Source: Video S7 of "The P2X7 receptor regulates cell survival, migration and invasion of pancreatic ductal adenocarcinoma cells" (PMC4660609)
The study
The authors grow human pancreatic ductal adenocarcinoma cell lines in culture and test what P2X7, a cell-surface receptor activated by extracellular ATP, does in their behaviour, using drugs that activate or block it.

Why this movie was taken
It is the drug-treated half of a wound-type assay; the untreated half is a separate movie (Video S6). Panc-1 cells were grown to confluence in the two chambers of a silicone insert. The insert was lifted out, leaving a cell-free gap without scraping the cells, and medium with 10 µM AZ10606120, an allosteric P2X7 inhibitor, was added. Single panel, phase contrast, 10x objective, no fluorescent marker. Pictures were taken every hour for 24 h; this file has 13 frames, so probably about 2 h per frame. The printed clock ends at 24 h. The scale label is hard to read. It is not clear whether a proliferation blocker (aphidicolin) was also present.

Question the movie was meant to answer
How do Panc-1 cells at the edges of a gap behave over 24 h when P2X7 is inhibited?

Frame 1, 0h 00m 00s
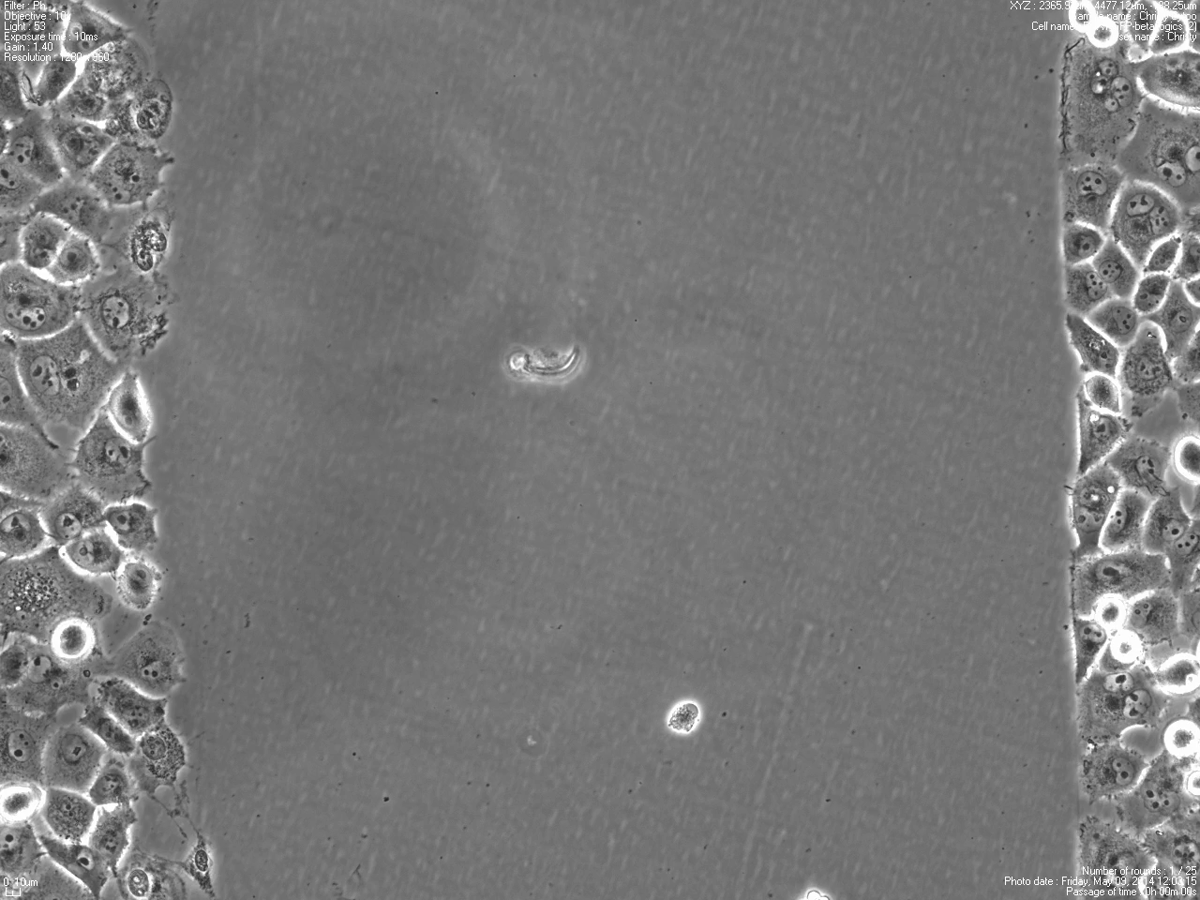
Two sheets of Panc-1 cells, a human pancreatic ductal adenocarcinoma line, face each other across bare substrate. Cells at such a free edge normally lose contact inhibition on one side, polarise, push out actin-driven lamellipodia, grip the substrate through integrin adhesions and pull forward with myosin; Panc-1 cells have partly mesenchymal traits and often advance loosely. P2X7 is an ATP-gated cation channel whose opening lets in Ca2+ and Na+ and lets out K+, signals that can feed into cytoskeletal control. Because lifting out an insert tears few cells, the ATP reaching the receptor probably comes mostly from the cells' own release. AZ10606120 blocks P2X7 allosterically, so the test is whether edge cells still advance without that input.

At time zero the cells have barely begun to respond. The margin on one side is still moulded straight by the insert wall, its border cells flattened against a line with no broad lamellipodia. The opposite margin is more ragged, with frayed rims and a few thin processes, perhaps from cells tugged as the insert came away. Most cells are spread, with prominent nucleoli and some apparently multinucleate; the scattered bright, round ones could be mitotic, dying or loosely attached. The gap holds only a couple of isolated cells or fragments.

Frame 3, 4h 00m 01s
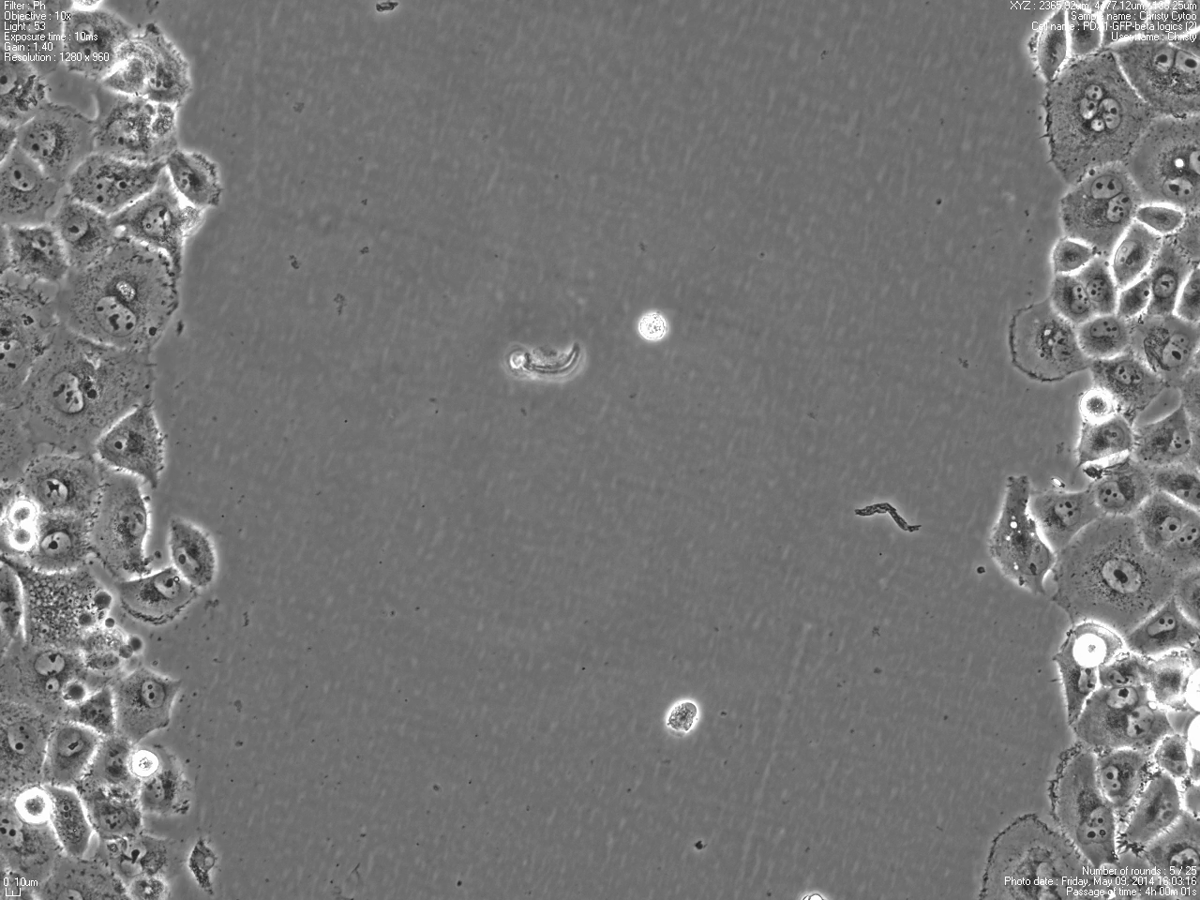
The edge cells have polarised into the gap despite the P2X7 inhibitor, so blocking the receptor does not prevent the first protrusive response. On the margin moulded by the insert, several cells spread broad lamellae with dark, ruffled rims, probably built by Arp2/3-driven actin assembly. This front gains roughly 10 µm in each of the first two 2 h intervals, a slow but steady start rather than a single burst of spreading. One cell has drawn ahead with little neighbour contact, while others have barely left the old line, so the front moves as individuals.

The ragged margin gains somewhat less. A few cells edge outward and swap places, one pair turning about each other, with little net advance.

Behind that edge, a rounded cell has become a tight doublet, probably dividing; aphidicolin would not stop a cell already past S phase. A nearby granular cell bordered by dark vesicles may be stressed or dying. The untreated cells narrow their gap about twice as much by 4 h, but their sheet is more crowded, so the drug need not be the whole reason.

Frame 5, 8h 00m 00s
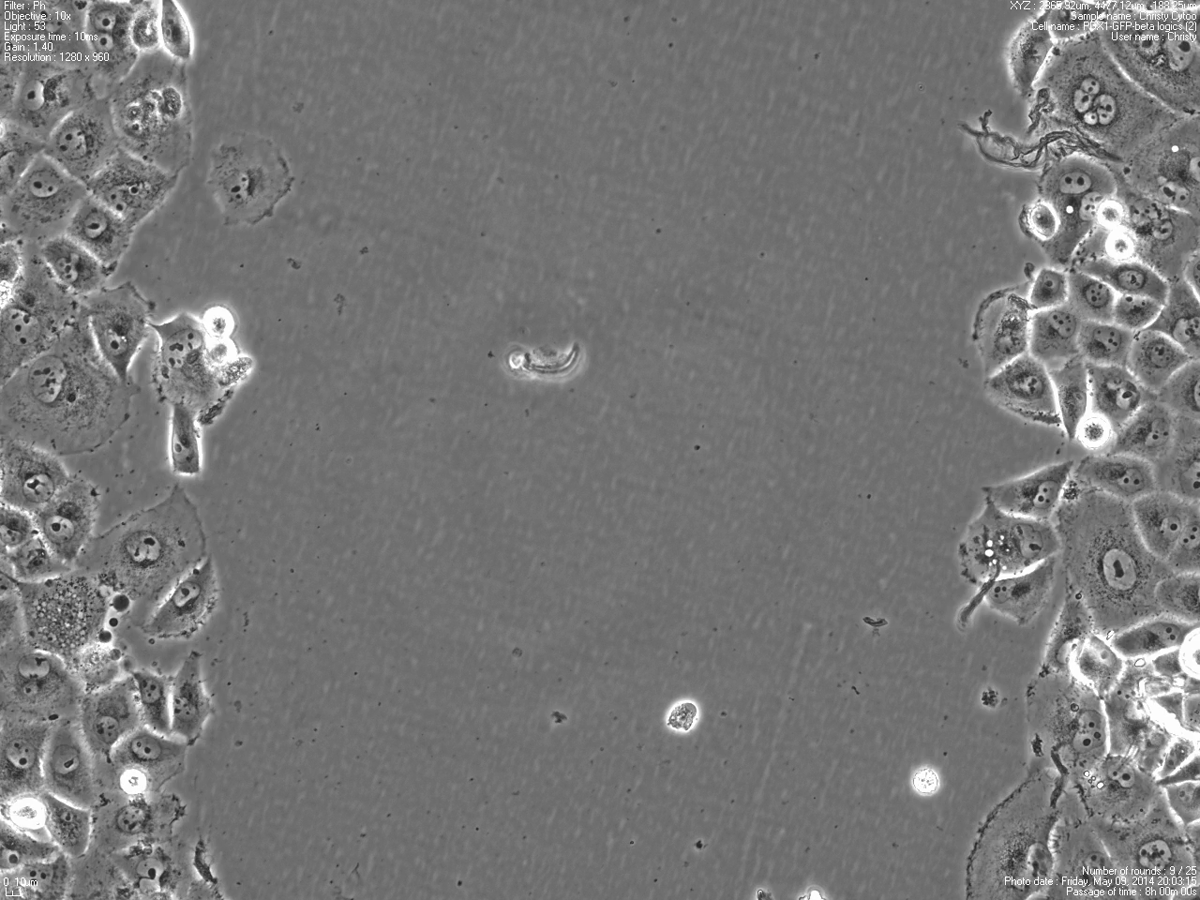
P2X7-inhibited edge cells now move their whole bodies into the gap, so the early spreading has become real migration, most clearly on the ragged margin. There, one cell leaves the sheet as a narrow, tapered cell by 6 h, then flattens with protrusions around much of its border, free of neighbours. A large cell also pulls clear behind a ruffled front, with a spindle-shaped cell attached. Adhesion between these cells is probably weak enough that leaders detach instead of towing the sheet, leaving bare notches behind them. Those lone cells add little covered ground: the moulded margin, creeping forward as small groups behind broad, dark-rimmed lamellae, gains more on average, about 30 µm against 17 µm.

Division continues: a cell beside the large leader rounds up by 6 h and is a doublet by 8 h, and the earlier doublet behind this edge has reflattened into what look like two small daughters, supporting mitosis. These could be cells already past S phase, so aphidicolin is not excluded. Most of the gap remains open.

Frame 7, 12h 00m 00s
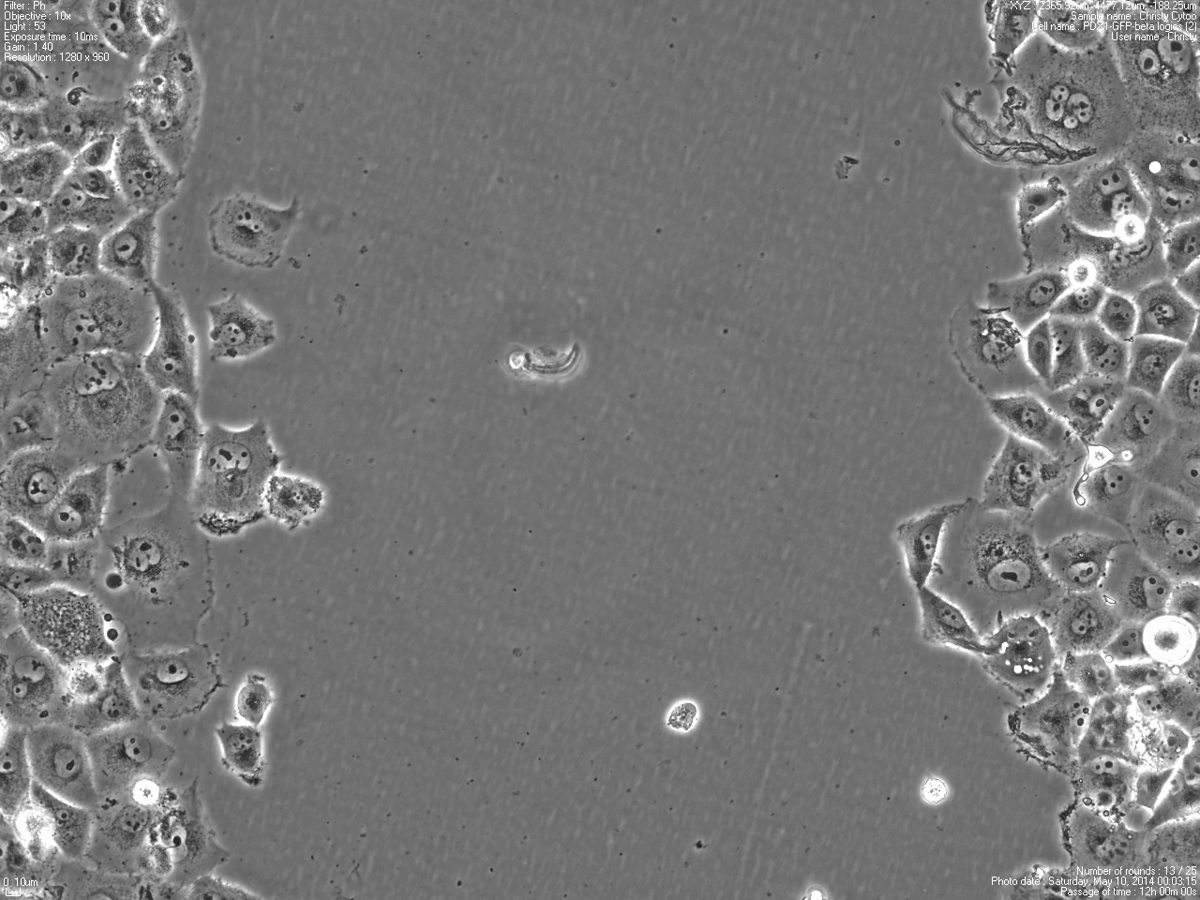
The P2X7-inhibited cells keep migrating, but they scatter and rearrange more than they advance as a sheet. On the ragged margin, two small cells that had lain side by side at the edge pull away in tandem. The bright doublet separates: one cell is flattened and alone by 10 h, while the other is probably the granular cell now beside the large leader, consistent with division. That leader travels largely along the margin, and the first free cell barely advances despite a new pointed protrusion, so motility here lacks steady direction.

On the moulded margin, a large cell from behind the edge surges forward, mostly after 10 h, its nucleus shifting about 60 µm. Its broad lamella opens among smaller edge cells, which end up stretched around its front, suggesting loose junctions that let neighbours slide. Farther along, a previously broad lamella has withdrawn, so adhesion is not always consolidated.

A cell that had stayed rounded near this edge since about 2 h is now shrunken with beaded processes, probably dying rather than held in mitosis. Most of the gap remains open.

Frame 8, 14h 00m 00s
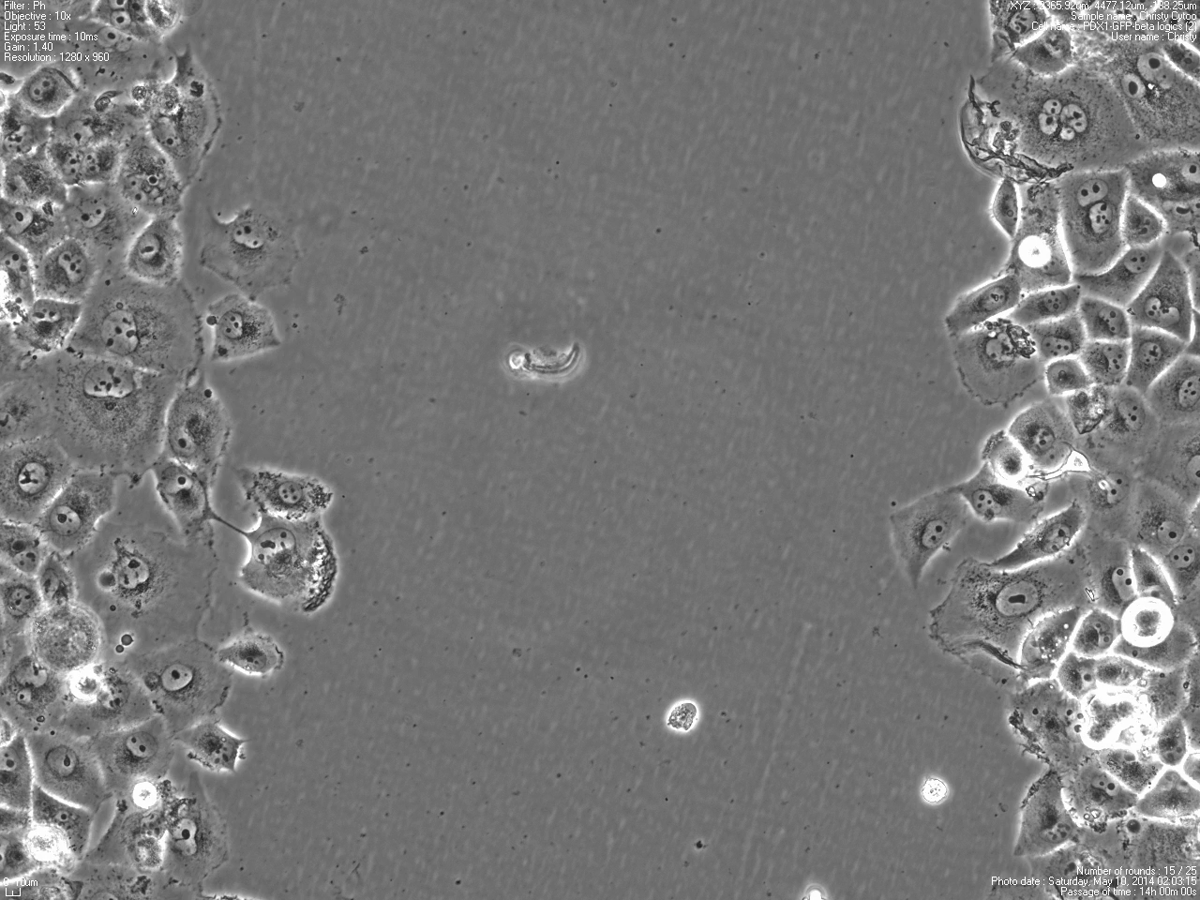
The P2X7-inhibited cells still polarise and move, but only a few gain ground. On the ragged margin, the large leader that had travelled along the edge has turned into the gap. Its ruffled front, at first on its flank, now faces bare substrate, and a thin strand ties its rear to a cell in the sheet. Front actin assembly probably reoriented while the rear adhesion or junction was slow to release. The granular cell has swapped sides with it and flattened. Nearby free cells gain little: the tandem pair separates, one drifting back toward the sheet, and another single cell now touches the margin.

On the moulded margin, the small cells stretched around the large cell have moved off its front, and one is probably the broad cell now beside it. The large cell exposes its own ruffled lamella but advances little, supporting loose junctions. A newly rounded cell nearby could be entering mitosis or detaching; an older rounded cell deeper in remains undivided.

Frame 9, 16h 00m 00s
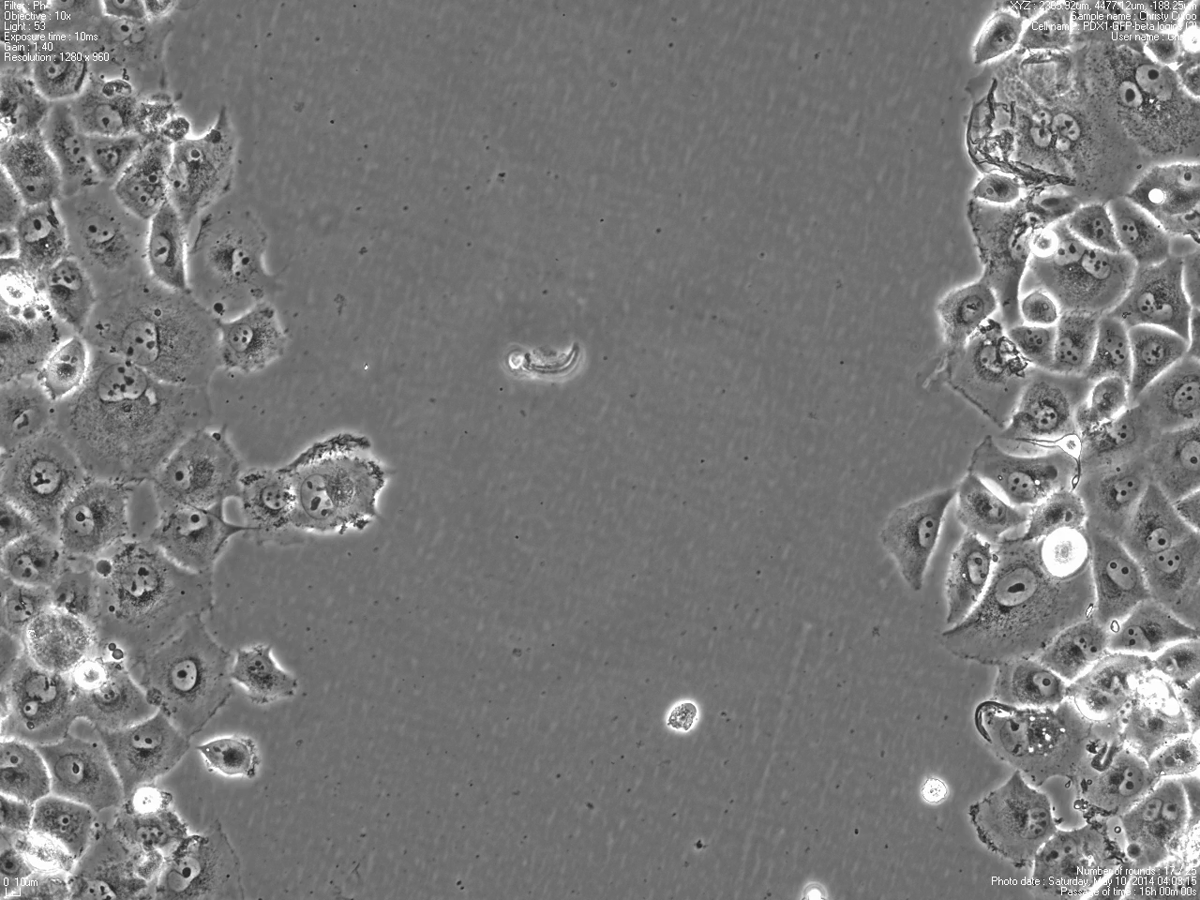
The P2X7-inhibited cells can still lead, but most movement exchanges neighbours rather than closing the gap. On the ragged margin, the large leader goes deeper into the gap, and its ruffles now wrap its outer end and flanks, so actin assembly has been redirected again. A smaller cell, probably the granular one, has fallen in behind it and a short strand still reaches the sheet, suggesting that some junctions stretch rather than break. Two earlier free cells barely advance while the sheet spreads up to them.

On the moulded margin, a spindle-shaped cell has slid along the large cell and onto its front. The large cell's ruffled lamella there has withdrawn, perhaps through contact inhibition of locomotion. The free cell beside it hardly moves.

A bright round cell now sits on the large cell. If it is the one recently seen rounded deeper in, that displacement favours loose attachment over mitosis, but its identity is uncertain across two hours.

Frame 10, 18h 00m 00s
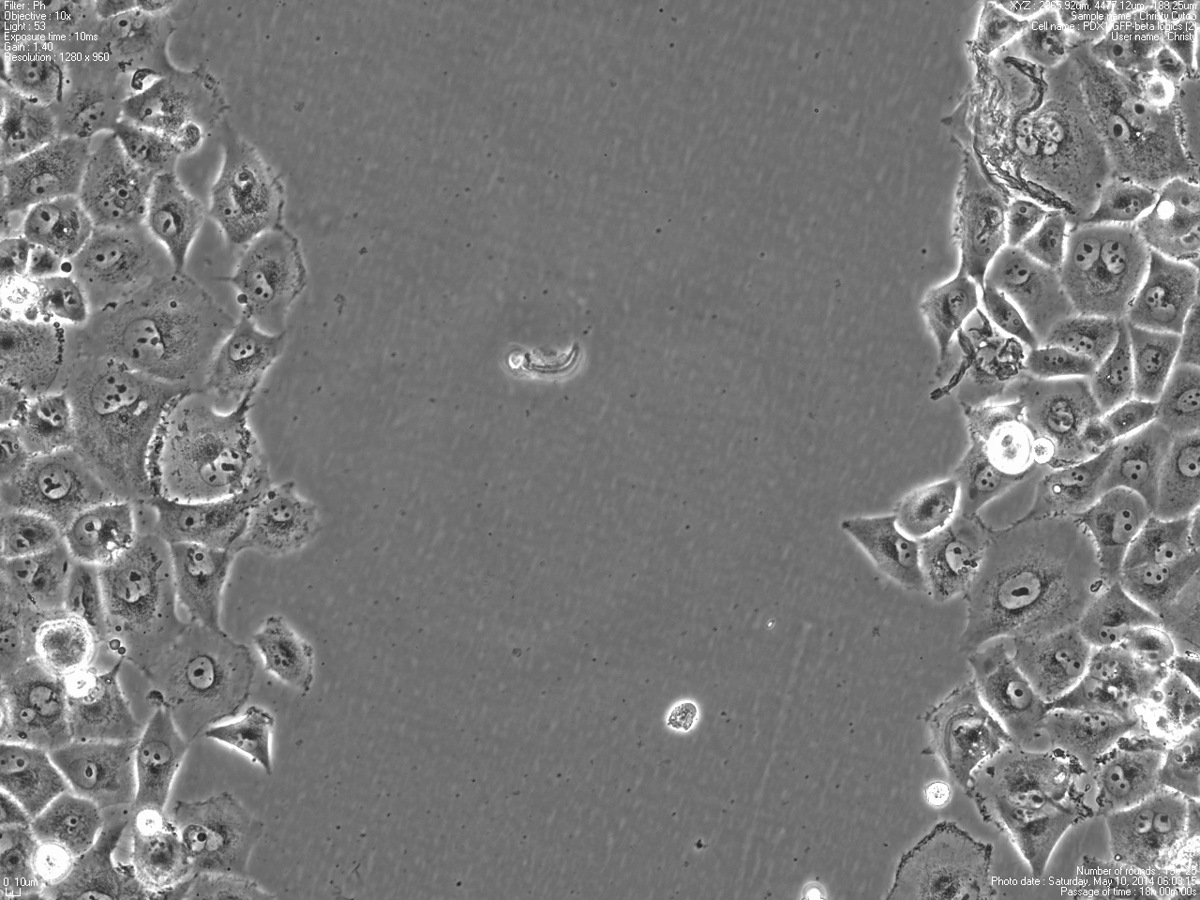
The P2X7-inhibited cells still move readily, but their polarity is unstable and hard-won ground can be lost. On the ragged margin, the large cell now wedged into the sheet edge is the former leader, recognisable by the same bar-shaped nucleolus among smaller ones. Its nucleus has backed about 70 µm out of the gap, its ruffles now largely face its neighbours, and a smaller cell, probably its follower, lies outside it. Rac-driven protrusion probably switched sides while the retained junction or rear adhesion drew it home. Elsewhere on this margin, edge cells creep forward together, and one free cell spreads from compact to triangular.

On the moulded margin, the free cell that had hardly moved now pushes a pointed tip outward. The spindle-shaped cell, probably the one with granules beside its nucleus, has shortened and come up behind it with another small cell. The large cell stays put but spreads a lamella back toward the sheet, into room its neighbours left. Nearby, the vesicle-laden cell's curled ruffle flattens into an advancing lamella.

The bright round cell has probably shifted again, undivided, strengthening loose attachment over mitosis. The gap remains wide open.

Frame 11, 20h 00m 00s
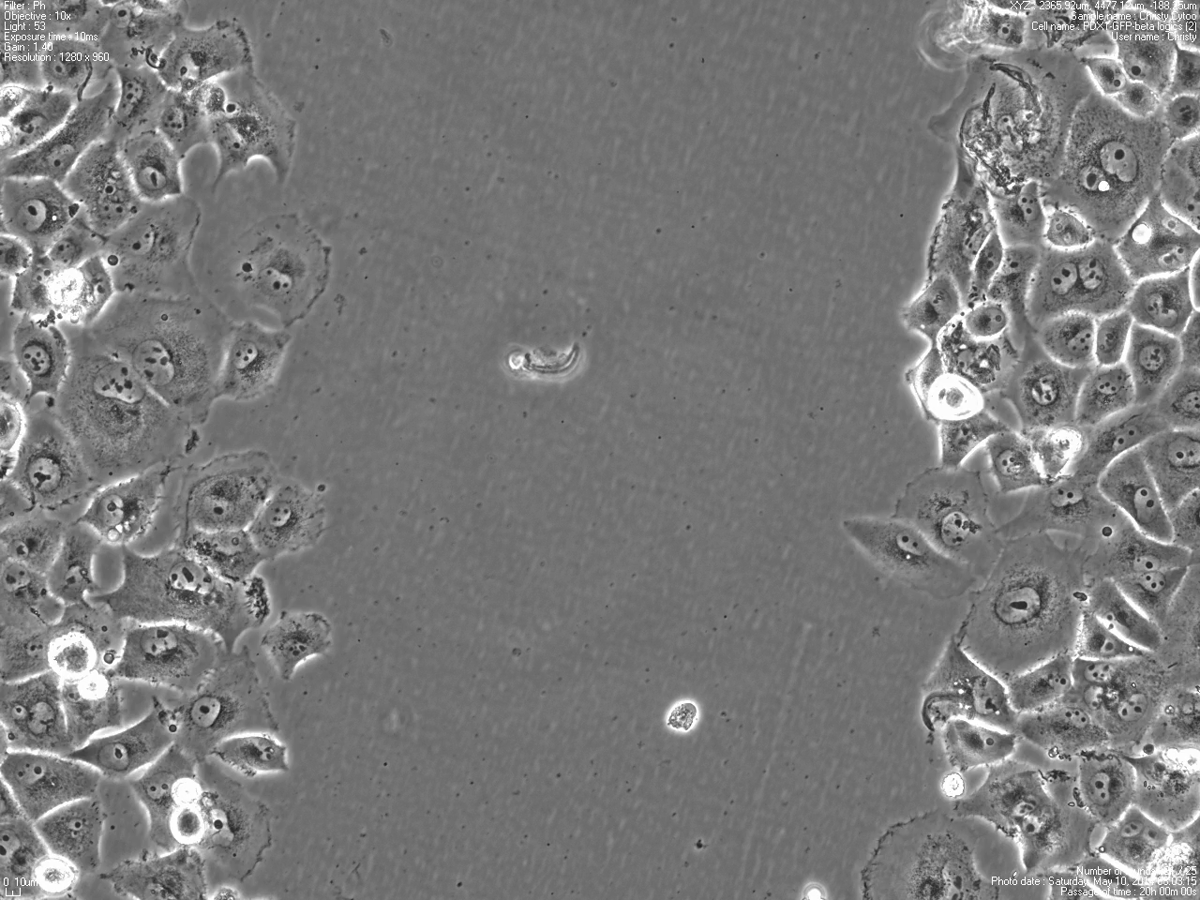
The P2X7-inhibited cells still spread vigorously, but this interval gives flatter bodies and new neighbours more than forward travel. On the moulded margin, the pointed leader's tip stays almost in place while its rear and outer flank fan into a thin lamella touching the large cell. One of the two cells behind it, probably recognisable by granules beside its nucleus, flattens broadly alongside; the other has left, perhaps toward the sheet. Adhesion seems to be supporting spreading without enough coordinated traction to carry the group forward.

The vesicle-laden cell's lamella has curled back into a dark ruffle, so its earlier advance was not secured. Farther along, another large cell does extend its broad front.

On the ragged margin, one edge cell becomes nearly disc-shaped, with lamella around most of its border and bare substrate behind it. The former leader, known by its nucleoli, has travelled about 80 µm, mostly along the margin, past its smaller neighbours. It has lost most of its ruffles but raises a new, compact dark one on the side facing the gap, so it is repolarising outward. The bright round cell shifts outward again, still undivided, consistent with loose attachment.

